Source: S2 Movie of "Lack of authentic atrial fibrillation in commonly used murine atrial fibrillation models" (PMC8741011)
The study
The authors profile several mouse models used to study atrial fibrillation, using electrocardiograms, electrodes inside the atrium, histology and optical mapping of electrical activity in isolated hearts.

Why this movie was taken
It belongs to the acute drug model. A heart from a C57BL/6 mouse is isolated, perfused at 37°C with carbachol (1 µM, mimics parasympathetic stimulation), and burst paced at the right atrium (100 Hz for 10 s) to induce atrial tachyarrhythmia. The left atrium is filmed after pacing. This is a different heart from S1 Movie. The dye is Di-4-ANEPPS, which reports membrane potential (excited at 530 nm, emission above 580 nm); images were smoothed in space and time. Single panel: a grey image of the tissue; the colour code of any overlaid signal is not stated. Printed clock 244.750 to 261.250 ms (camera frames 446 to 476 of 809), about 0.55 ms per camera frame; the methods give 3000 frames/s, which does not match. The file has more frames than distinct images, so images repeat. Scale bar 1 mm.

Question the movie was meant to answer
Where does electrical excitation appear in the left atrium during induced tachyarrhythmia, and how, if at all, does it spread?

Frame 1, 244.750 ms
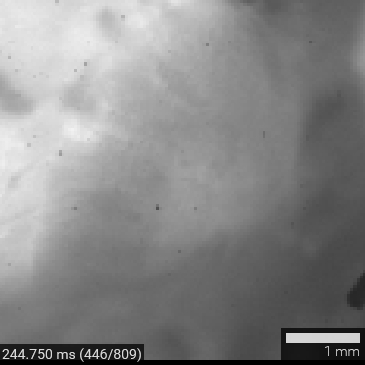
The left atrium is a thin sheet of cardiomyocytes joined by gap junctions. Each cell fires when sodium channels open, and the current it passes to its neighbours carries excitation onward. In a normal beat, the wave arrives from the right atrium and dies out because the cells behind it are refractory. Carbachol undermines that safeguard: in atrial muscle generally, M2 receptors acting through Gβγ open GIRK potassium channels, which shorten the action potential and the refractory period. A wave can then fit into a smaller circuit and re-enter tissue it has just left, and burst pacing supplies the trigger. The movie asks whether excitation here enters from an edge, arises at a focus or circulates.

At this moment the atrium shows no recognisable depolarised region. The broad rounded lobe filling the middle of this roughly 5 mm field, probably the appendage, appears only as grey tissue with no distinct signal laid over it. Its uneven brightness more likely reflects dye loading, wall thickness and illumination than membrane potential. The muscle is therefore probably between activations, although depolarisation too weak to be displayed cannot be excluded. One frame cannot show whether tachyarrhythmia is under way, or whether these cells are still refractory or ready to fire.

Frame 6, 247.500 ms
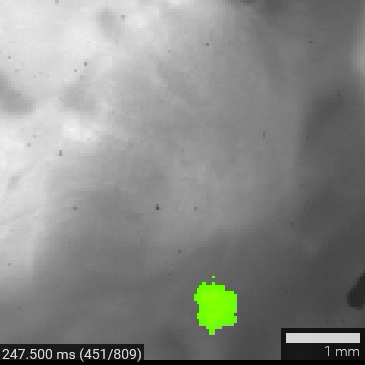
A small group of cells beyond the lower margin of the central lobe has now depolarised, and excitation is spreading out from it. The overlaid signal, whose scale is not given but which probably marks activated muscle, was absent at 245.850 ms. By 246.950 ms it marked a spot about 0.25 mm wide, and one camera frame later a patch roughly 0.6 by 0.7 mm. Sodium current passing through gap junctions would recruit neighbours this way, so these cells were evidently excitable. The patch grew on all sides but furthest away from the lobe, which could reflect fibre direction or wall thickness. Smoothing and the display cutoff make a conduction speed unreliable.

Unmarked tissue surrounds the patch, so no wave visibly entered from the field's edge. That fits a local focus, but also breakthrough from a deeper layer or a re-entrant path too weak to display. The lobe itself remains without visible activation.

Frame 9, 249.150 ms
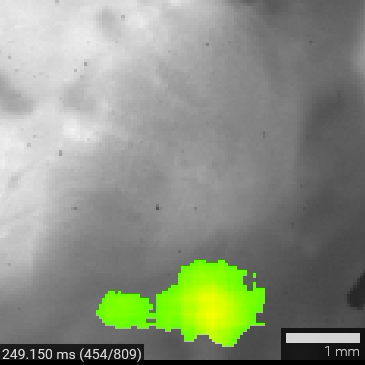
Excitation is now spreading in both directions along the lobe's lower margin and also toward the lobe, while the muscle where it began is still depolarising. Since 247.500 ms the first patch has widened from about 0.6 to 1.5 mm, gaining 0.4 to 0.5 mm on each side and about 0.3 mm toward the lobe. Its far side stopped by 248.600 ms along a notched line that no longer moves, probably the limit of the mapped area, so spread away from the lobe can no longer be judged. The bundles here may run along the margin, since conduction is generally faster along atrial fibres, but the evidence is only the modest difference among the remaining directions, and uneven signal strength could also produce it. The overlay has shifted along its scale at the patch's core, probably because those cells are further into their upstroke, which smoothing would prolong.

A second group of cells appeared activated at 248.600 ms, separated from the first by about 0.3 mm of unmarked tissue, and a thin bridge links them one camera frame later. The original wave may have crossed a weakly displayed strip, or a second breakthrough or focus may have fired. No marked tissue has yet visibly recovered, and no circuit is visible.

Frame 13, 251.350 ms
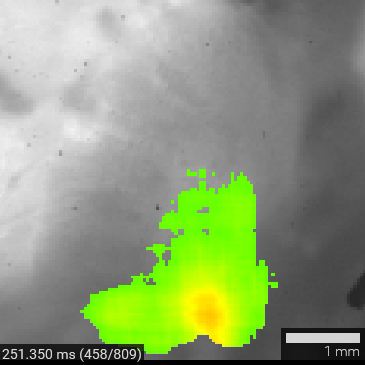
Excitation has now crossed into the lobe, so muscle that was silent in earlier frames is being recruited by the wave from below. For about a millisecond the front crept only some 0.2 mm toward the lobe. From 250.250 to 250.800 ms a narrow tongue of activation shot roughly 0.6 mm along one side, and by 251.350 ms the muscle beside it had filled in, with small gaps. A few cells feeding current into a larger mass could cause such a delay, followed by rapid conduction along a fibre bundle. However, the later jumps imply about 1 m/s, fast for mouse atrium, so broad, weak depolarisation crossing the display cutoff nearly together is at least as likely.

The two lower groups joined by 249.700 ms, yet the second has its own weak maximum, which keeps a separate breakthrough possible. The original core has stayed in place and strengthened, with no visible recovery, so this still looks like spread from a local source, not a circuit.

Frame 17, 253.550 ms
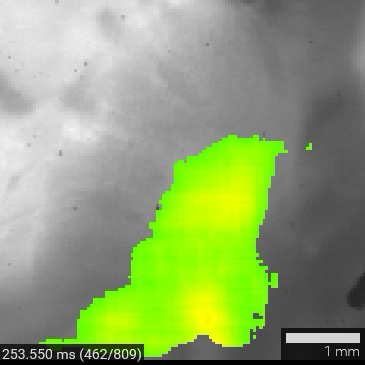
Excitation is now climbing through the lobe as a more coherent front, while the muscle where it began starts to decline. The leading edge advanced roughly 0.5 mm in 2.2 ms, about 0.2 m/s, close to the 0.25 to 0.33 m/s mapped in paced mouse atria elsewhere (PMC9992743). This is far slower than the earlier jump, which strengthens the suspicion that the jump was a display-cutoff effect. Cells behind the front have depolarised further, forming a second strong maximum within the lobe, as expected if they are completing their upstroke and feeding current forward.

The original core peaked at 251.350 to 251.900 ms, then weakened, and small gaps opened at the margin beside it by 253.550 ms. Early repolarisation is likely, perhaps hastened by GIRK current, though a fall so soon after activation could also reflect filtering. Beside the origin, the flank facing the darker tissue has stood at the same line since about 250 ms, probably another limit of the mapped area, not a barrier in the muscle. Further up, the lobe's flank has also barely moved until now, and there weak signal, a fibre border or block could be responsible. Excitation also extends along the lower margin, but no returning wave or circuit is visible.

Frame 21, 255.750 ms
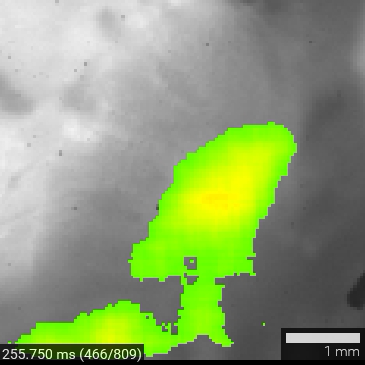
The wave now has a tail as well as a front: muscle near the origin is repolarising while the lobe is still strongly depolarised. The original core has faded steadily, and muscle on the flank beside it lost its signal first, from 253.550 ms. By 255.200 ms gaps had also opened on its other side, leaving only a narrow neck between the lobe and the lower margin. Because weakly marked edges vanished before the stronger core, the display cutoff partly shapes this order. The flank stayed marked for only about 5 ms, probably too brief to be a whole action potential even with GIRK current.

The lobe's maximum strengthened, yet its leading edge advanced only about 0.2 mm, under 0.1 m/s. The front may be meeting refractory muscle, a structural border or weak signal. Excitation moved about 0.4 mm outward along the lower margin, so the wave is dividing into two branches. Neither has re-entered the recovering muscle, so no circuit is visible.

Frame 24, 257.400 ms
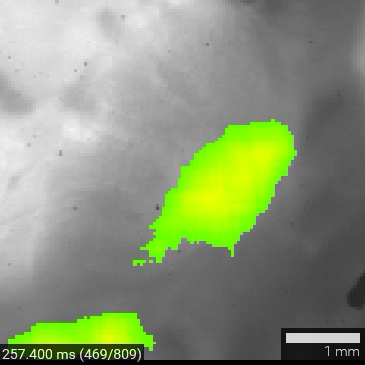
Repolarisation is now overtaking activation: the tail of the wave moves into the lobe while its front has almost stopped. The neck joining the lobe to the lower margin broke first at its lobe end by 256.300 ms and vanished by 257.400 ms, leaving two separate depolarised regions. The muscle at the origin has thus lost its signal after about 10 ms, a more plausible span for a shortened atrial action potential than the 5 ms on the flank, though the cutoff still trims it.

Near the lobe's midline, the tail advanced roughly 0.4 mm in 1.65 ms, against less than 0.1 mm for the leading edge. The lobe's strongest depolarisation has weakened, while muscle nearer its leading end holds its level, consistent with later activation there. A front stalled ahead of an advancing tail suggests block, a tissue border or weak signal, and the lobe's branch may be dying out.

The outward branch reached within about 0.1 mm of the field's edge at 255.750 ms and has stayed there, so it has run out of mapped muscle and may be continuing beyond view. The unmarked muscle between the two regions could offer a return path once excitable, but nothing visibly re-enters it.

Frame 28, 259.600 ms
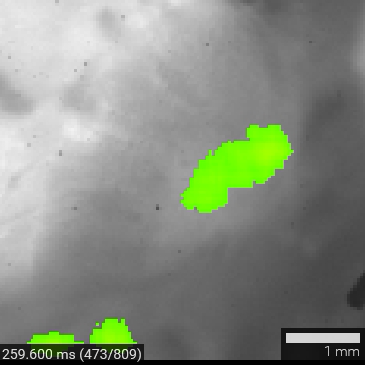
Repolarisation now dominates throughout the visible muscle, and the displayed wave is shrinking away. No new tissue became marked over these 2.2 ms, and the leading edge in the lobe stopped and slipped back slightly. Muscle ahead of it has either not been captured or depolarised too weakly to be displayed. The side nearest the origin withdrew about 0.4 mm. The lobe's earlier maximum faded, leaving the strongest signal at the leading end, as expected if cells recover in roughly the order they fired.

The lobe's flanks are also shrinking inward, with a large loss in the last 0.55 ms. A travelling tail alone would not do this; broad repolarisation crossing the display cutoff probably contributes, so the tail speed noted earlier is uncertain.

The branch at the lower margin, which had run to the field's edge, has withdrawn from it and shrunk into two islands around its former maxima, which may mark stronger signal rather than separate sources. Nothing visibly re-enters the recovered muscle between branches, although weak or out-of-field activity remains possible.

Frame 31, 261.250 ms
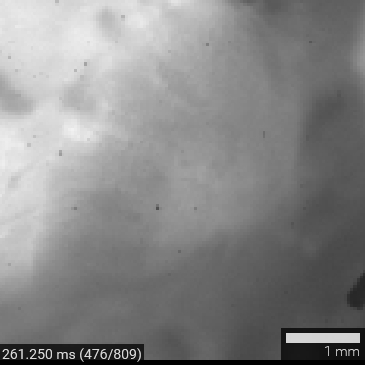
The activation has ended in the visible atrium: by 261.250 ms no muscle remains above the display cutoff, about 14 ms after the first cells fired. Potassium currents, probably including carbachol-driven GIRK, are returning these cells toward rest. The lobe's depolarised band broke apart by 260.150 ms. By 260.700 ms only a patch about 0.4 mm wide and a tiny fragment remained at its leading end, among the last tissue to activate, besides specks at the lower margin.

The order supports recovery broadly following activation, but not a clean travelling tail. A mid-lobe remnant briefly outlasted muscle around it, and the lower-margin islands shrank in place and vanished together with the lobe's last signal. Near-simultaneous repolarisation crossing the cutoff fits better.

This interval therefore shows one activation that appeared locally, spread and divided, with no visible re-entry. Its lobe branch faded within view, but its outward branch had reached the field's edge, so excitation may have left the field there. A focus or breakthrough remains likelier than a circuit within view, but a path in deeper layers or beyond the lower edge is possible. Only another activation could show whether the source repeats.

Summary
Left atrial cardiomyocytes pass excitation through gap junctions: sodium current depolarises each cell and its neighbours, then potassium currents restore rest. Carbachol is known to open GIRK channels, shortening refractoriness and favouring re-entry, and mice lacking GIRK4 resist pacing-induced atrial fibrillation (PMC5905881); the movie does not measure that current.

No muscle was visibly active at 244.750 ms. By 246.950 ms a small group of cells beyond the lobe's lower margin had depolarised. Excitation spread along that margin, where a second patch appeared at 248.600 ms and joined the first by 249.700 ms. It entered the lobe at about 250.8 ms and advanced to 253.550 ms, when the origin was already weakening. By 257.400 ms the origin had lost its signal, separating a lobe branch from a lower-margin branch that had reached the field's edge. The lobe's front stalled, and all displayed activation had ended by 261.250 ms, about 14 ms after onset.

The file continues beyond the notes, to 344.300 ms, and two more activations follow, at 283.800 and 321.750 ms. Both begin within about 0.2 mm of the first site, again light up the second patch, and climb the lobe. They are larger: about 8.5 mm² is marked at their peak against 5.0 mm² in the first. The intervals, 36.9 and 38.0 ms, give about 27 activations per second by the printed clock. The same 0.55 ms step is printed in a control recording from this study, which supports the clock; at 3000 frames/s the rate would be higher still. The display cutoff and smoothing limit all timings.

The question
The movie answers most of it. Excitation first appears as a small island beyond the lobe's lower margin (246.950 ms), about 0.5 mm inside the limit of the mapped area and surrounded by unmarked muscle. It spreads along the margin (249.150 ms) and into the lobe (251.350 and 253.550 ms), divides (257.400 ms) and disappears (261.250 ms). Two further activations repeat this origin and route, each after more than 20 ms without sustained displayed activity.

A fast rhythm with a fixed site of first appearance is therefore visible. At about 1,600 per minute it is far above the sinus rate of roughly 515 per minute reported in mice elsewhere (PMC3489853), as expected of tachyarrhythmia. Within view, no wave circulates or re-enters recovered tissue, and a circuit confined to this field should keep some muscle active throughout the cycle. The pattern fits a repeating focus, or repeated breakthrough or entry from a driver elsewhere. Re-entry through deep, weakly displayed or out-of-field muscle, leaving by the same exit each time, remains possible.

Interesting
1. A second group of cells activated 1.65 ms after the first, apart from it, and kept its own maximum. It appeared again in the next two activations, so it is a fixed feature of this atrium and not a chance event. It could be another breakthrough or a strong-signal area reached through poorly displayed muscle. Confidence in separate sources is low. Unthresholded single-pixel upstroke times and simultaneous endocardial mapping would test this.

2. The first activation's front nearly stopped by 257.400 ms, but the next two reached about 0.7 mm further and also marked a wide strip along the lobe's flank. The stall was therefore not a permanent anatomical barrier. Signal peaked at the lobe's leading end about 5.6 ms after the origin in the first activation, against 3.4 and 3.0 ms in the later ones, so the first was weaker and probably conducted more slowly. Incompletely recovered muscle, or a smaller signal falling below the cutoff, could explain this. Microelectrodes beyond the front and raw optical traces over many cycles would distinguish them.

3. Muscle at the origin stayed marked for about 10, 10.5 and 11 ms in the three activations, while tissue shared by all three averaged 7.2, 9.4 and 9.8 ms. Stronger signals thus stay marked longer, and the cutoff trims every duration. These cells fire again after about 37 ms, near the 36 ms atrial refractory period reported without carbachol during 100 ms pacing (PMC3489853), so the movie alone does not prove GIRK shortening. Raw optical traces before and after carbachol, with tertiapin-Q to block GIRK, would test it.

